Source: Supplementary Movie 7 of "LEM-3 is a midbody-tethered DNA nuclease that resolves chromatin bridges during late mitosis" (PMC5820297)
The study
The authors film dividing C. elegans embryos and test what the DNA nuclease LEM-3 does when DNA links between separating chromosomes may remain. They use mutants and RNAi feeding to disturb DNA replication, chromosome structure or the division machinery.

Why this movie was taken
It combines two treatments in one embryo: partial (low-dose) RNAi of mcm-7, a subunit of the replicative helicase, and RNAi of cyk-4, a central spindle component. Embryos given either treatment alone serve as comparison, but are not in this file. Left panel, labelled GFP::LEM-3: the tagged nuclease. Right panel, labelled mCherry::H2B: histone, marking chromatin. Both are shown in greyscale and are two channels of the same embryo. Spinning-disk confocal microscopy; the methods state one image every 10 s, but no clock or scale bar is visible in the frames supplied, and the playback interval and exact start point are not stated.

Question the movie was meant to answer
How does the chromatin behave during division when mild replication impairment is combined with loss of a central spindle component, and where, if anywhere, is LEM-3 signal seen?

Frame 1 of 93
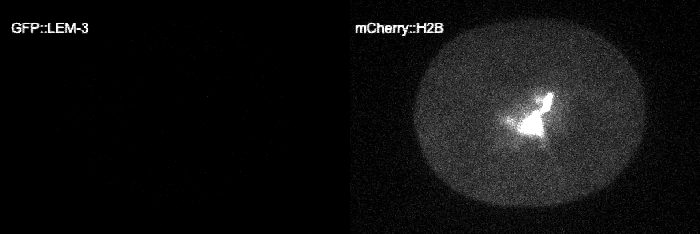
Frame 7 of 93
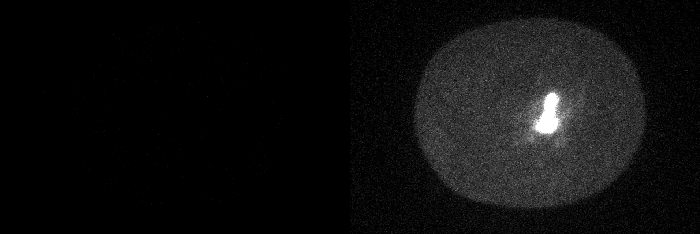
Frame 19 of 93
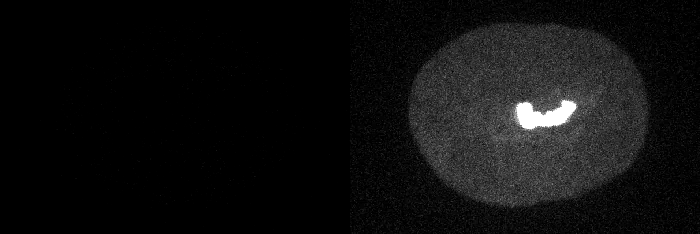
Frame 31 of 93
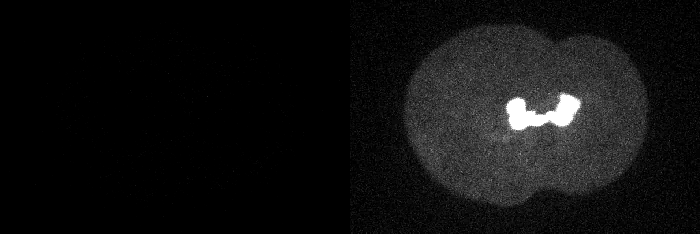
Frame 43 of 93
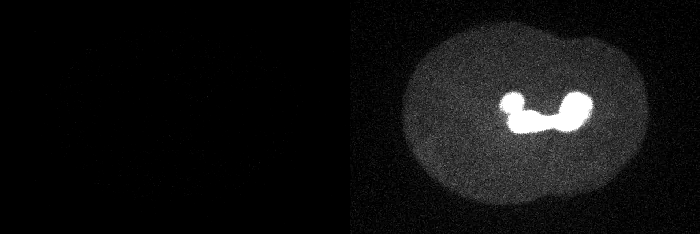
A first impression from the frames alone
Sister separation fails at one end of the plate while the other end parts freely. Seen: the narrow end opens into a V at frame 11 and a U by frame 14, while the thick end is drawn into a continuous bridge that never breaks. If replication defects were spread evenly, several bridges along the plate would be expected. Inference: one parental genome, or one group of chromosomes, may be less completely replicated when MCM-7 is limiting, for example because one pronucleus imports or loads less helicase. The notes report a similar one-sided opening in related embryos.

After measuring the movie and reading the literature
One end of the chromosome plate sticks
When DNA copying is mildly impaired in a worm zygote, one end of the chromosome plate splits cleanly while the other is drawn into a bridge; in two sister movies the stuck end comes from one parent's pronucleus (the sperm's in the one embryo where this could be followed), but two embryos in the paper's figures are not clearly one-sided.

In this zygote, mildly depleted of a replicative helicase subunit and of a central spindle protein, the chromosomes form one plate and then part at one end. No pixel row is split in frames 8-10, 4 at frame 11, 8-13 in frames 12-18 and 19 by frame 25, at the upper, narrower end; the lower end stays one object and thins from 17 to about 8 pixels without breaking by frame 30. The observation holds in this embryo. The display is heavily clipped, so 'one bridge' means one visible mass.

The interpretation was that one parental genome is less replicated. The tests it needs, parent labels and a replication reporter, are not in these data, and no wild-type first prophase was available. This movie opens with two unmerged clumps; the lower, ragged one becomes the stuck end, but its parent cannot be known.

Two other movies are more informative. In Movie 3, mcm-7 RNAi, both pronuclei are visible before they meet. The migrating maternal one condenses into bright threads; the paternal one stays smooth, although nearly equal in size and total histone signal. The paternal set is then faint, late to the plate, and lies at the bridging end. In Movie 6, mcm-7 with zen-4, the pronucleus farther from the polar body gives the faint, late set, and its end stays joined. Thus 2 of 2 movies with visible pronuclei tie the stuck end to one set; one is directly paternal, one by inference. A capg-1 embryo bridges nearer mid-plate and a phosphomutant without RNAi does not bridge.

Evidence against a general rule comes from the paper's figures. A second mcm-7+cyk-4 embryo (Fig. 2c) has an uneven plate at 0 s, bright above and dim below, yet later appears linked at both edges. The lem-3 embryo in Fig. 3a bridges near mid-plate. So 3 of 5 mcm-7 bridges judged are one-sided. Brightness ratios were unequal in a control too and were discarded. Male nuclei were reported to show stronger early EdU, not favouring simple paternal slowness.

The condensation-bridge link under mcm-7 RNAi is known (PMC4521082), and paternal-only bridging at the first division is known in flies (PMC4491702). The searches made found no parent-specific effect of limiting MCM in worms. The source paper shows this embryo in Supplementary Fig. 3 without comment on the side.

Seen: one-sided separation in three movies and unequal pronuclear condensation in two. Untested: under-replication, helicase import, and whether the affected set is usually paternal.

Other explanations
1. Random local bridges: a few under-replicated chromosomes, irrespective of parent (about 30%). For: only 4/9 embryos bridge; 2 of 5 mcm-7 bridges judged are not one-sided; Movie 7 has no parent label. Against: in Movies 3 and 6 the stuck end coincides with a late, faint set (2 of 2 movies where pronuclei are visible).
2. Late congression: the lower clump was not properly attached when anaphase began (about 12%). For: it is ragged to about frame 7. Against: the plate is compact at frames 8-10 and the link persists for minutes; late congression may itself follow poor condensation.
3. Imaging: clipping and one plane hide a bridge at the open end or gaps elsewhere (about 8%). For: 60-69% of the mask is clipped. Against: background shows in the notch from frame 12 on, and less clipped Movie 3 agrees.
4. Normal maternal-first condensation, unrelated to replication: could account for the prophase difference in Movies 3 and 6; cannot be excluded because the control is missing. It would not by itself explain bridging.

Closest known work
PMC4521082 (Sonneville 2015; opened; figures not viewed): mcm-7 RNAi in C. elegans zygotes blocks replication, prophase condensation and segregation, with about half H2B; 17-8% doses give occasional bridges. Same: treatment, stage, condensation-bridge link. Differs: no parent-specific failure in passages read; stronger early EdU in the male nucleus.
PMC4491702 (Drosophila HP1E; opened): the paternal genome condenses late and bridges at the first mitosis. Same: parent-specific first-division bridge. Differs: fly, paternal-effect gene, mainly sex chromosomes.
PMC3576397 (mouse, damaged sperm delays paternal replication; abstract only).
PMC7544505 (C. elegans parental genome merging; abstract only).
Left as new: unequal condensation of the two pronuclei, with bridging of the less condensed set, when MCM-7 is limiting in a worm zygote (2 embryos).

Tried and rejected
Set brightness ratio as a test of half-replication: medians of top/bottom were 2.36 (Movie 3), 0.73 (Movie 6), 0.66 (Movie 7), but also 1.71 in the no-RNAi Movie 8 and 0.77 in Movie 5, with clipping in most, so dropped. Component splitting in Movie 6 failed because the sets merge at that threshold. 'The thick end bridges' rejected as a general rule: in Movie 6 the faint, thin end bridges. 'Always one-sided' rejected: Fig. 2c embryo appears linked at both edges. Parent assignment in Movie 7 is impossible: no pronuclei or polar body in the frames.

